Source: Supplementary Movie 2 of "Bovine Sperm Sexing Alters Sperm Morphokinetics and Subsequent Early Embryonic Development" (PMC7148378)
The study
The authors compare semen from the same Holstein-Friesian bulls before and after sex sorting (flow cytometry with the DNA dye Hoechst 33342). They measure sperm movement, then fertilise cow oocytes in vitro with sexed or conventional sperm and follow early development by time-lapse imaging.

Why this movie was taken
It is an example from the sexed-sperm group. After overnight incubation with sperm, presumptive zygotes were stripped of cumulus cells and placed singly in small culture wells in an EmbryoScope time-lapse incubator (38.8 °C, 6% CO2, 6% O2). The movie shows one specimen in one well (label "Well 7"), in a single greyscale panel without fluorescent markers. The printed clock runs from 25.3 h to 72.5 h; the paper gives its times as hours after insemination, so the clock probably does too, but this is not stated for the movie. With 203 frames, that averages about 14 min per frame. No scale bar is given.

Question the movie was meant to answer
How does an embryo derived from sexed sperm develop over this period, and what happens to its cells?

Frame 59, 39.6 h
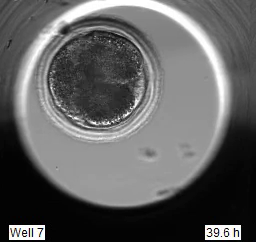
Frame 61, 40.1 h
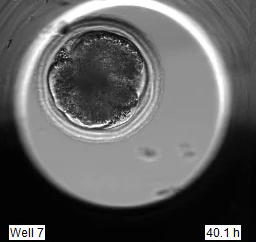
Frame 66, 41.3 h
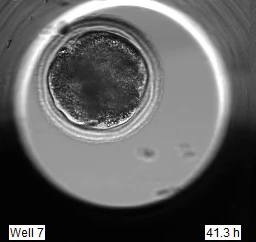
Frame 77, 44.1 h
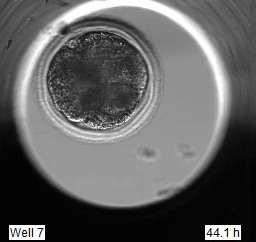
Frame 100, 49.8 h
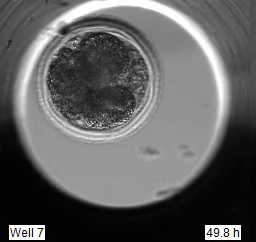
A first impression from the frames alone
The brief line at 39.6 h lies close to the later permanent compartment boundary. At 39.6 h a pale line ran inward from one flank between two lipid-rich masses, then became diffuse. From about 50.7 h a pale boundary sharpens on the same flank at nearly the same level and angle. It lasts to 72.5 h, and a faint line or lipid edge is sometimes visible there in between (43.8-46.5 h). If the site is the same, the 39.6 h line was probably a real furrow, hidden by lipid when the blastomeres pressed together and exposed again as they rounded. The notes never make this link. It would date the cleavage to within about half an hour instead of leaving an 8 h window.

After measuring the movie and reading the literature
Early cleavage line reappears in the dying embryo
In one cow embryo that later dies, the line that appears when the egg first splits at about 39.6 h lies within a few pixels of the border seen in the dead embryo and can mostly be followed in between, so that border was probably made by the first split and not at a later time.

First, what could not be tested: there is no membrane label, no second focal plane and no second dying embryo. Two tests came out partly against the reading. An unrestricted search finds this line in only 2 of 36 frames at 62-97, because other edges are stronger, and tracking from 2 of 6 wrong starting levels ends on the same late border. So unbroken persistence is not shown.

What is seen is this. The zygote is undivided until 39.6 h (frame 59), when its outline becomes notched and a pale line runs inward from the right flank. The line template jumps to 20-24 in frames 59-61, above a maximum of about 15.6 in the 58 frames before. The line lies 2-5 px from the border seen after 59 h, in an embryo about 100 px wide. A band placed only from frames 59-61 holds the stronger ridge in 36 of 36 frames at 62-97 and 106 of 106 at 98-203, against 36 of 58 before cleavage; with wider control bands the counts are 28, 106 and 34. Placed from frame 59 alone, the widest comparison gives only 13 of 36. Arbitrary paths in the uncleaved egg of Movie 1 hold for 0-22 of 36 frames. The local angle is not constant.

Fading of a true border is seen in Movie 4, which divides and reaches blastocyst: its first border scores 37.7 at frame 16, 13.7 at frame 50 and 34.9 at frame 54, and tracking ends 3 px from an independent trace.

The likeliest account, at about 70%, is that the cleavage border was obscured and then exposed. The cause is untested. The border sharpens while the cytoplasm falls still (frame-to-frame correlation 0.59 at frames 81-89, 0.95 at 110-120) and after shrinkage at 135-141, which does not distinguish stillness from the rounding that the first reader proposed. Regression with re-formation (15%) and an incomplete furrow or organelle-poor zone (12%) remain open; a pale streak at frame 57 and a pre-cleavage preference for this level favour the latter.

The paper arrows this border at 61.5 h as blastomere lysis (Figure 4C) and, in what I read, does not trace it back. The nearest paper opened reports that lipid obscures real borders in sheep embryos; reverse and multipolar cleavage are known in cattle. What is left is a useful dating of one border in one embryo; other lobes stay undated.

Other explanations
1. Furrow regressed after 39.6 h and a border re-formed at the same site near 47-50 h: about 15%. For: weak intervals and a correlation dip to 0.42 at frame 90. Against: forward band test, lobes do not visibly round back to one smooth cell, no motion burst like frames 57-62.
2. Incomplete furrow or organelle-poor zone between lipid masses without a full membrane: about 12%. For: pale streak at frame 57 and level preference in 36/58 pre-cleavage frames. Against: abrupt onset with rim notches, long-lived sharp border. Only a membrane label would exclude it.
3. Two different lines brought together by rotation or chance: about 3%. Against: drift at most 1.5 px and rim features keep their place apart from slow drift. For: varying angle.
4. Optical or compression artefact: under 1%. Absent in Movie 1.

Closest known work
Nearest: PMC13677194 (opened by passages), sheep brightfield embryos, states that lipid texture can obscure real borders so that pressed blastomeres are merged. Same: the optical cause. Left as new: following one border in a cow embryo from first cleavage to death, n = 1.
PMC10036495 (opened by passages): bovine reverse cleavage, defined as complete division then refusion (1.6%), and multipolar cleavage (19.2%). Same event classes; the passages read give no test of hidden against lost borders.
PMC3348877 (opened by passages): bovine direct cleavage to 3 or 4 cells, resembling the multi-notched outline at 59-61.
PMC9528162 (opened by passages): 35.8% of cleaving bovine zygotes split into three or more.
PMC9356443 (opened by passages): human reverse cleavage as refusion.
PMC9604948, PMC13256426, PMC9670144: openings only.

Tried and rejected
Drift, duplicated frames and compression do not explain it. A fixed-position template failed at 72-80 (median 2.8) because the line sat 2-4 px higher. A band placed from the late line was circular and was replaced by bands placed from frames 59-61 or 59. Free search and tracking controls came out partly against continuity, so I withdraw the wording that the line persists unbroken. Movie 4 controls started elsewhere scored 2.0-7.4 and none ended at the true level. The shrinkage near 31.2-32 h shows no inward line and was not read as cleavage.

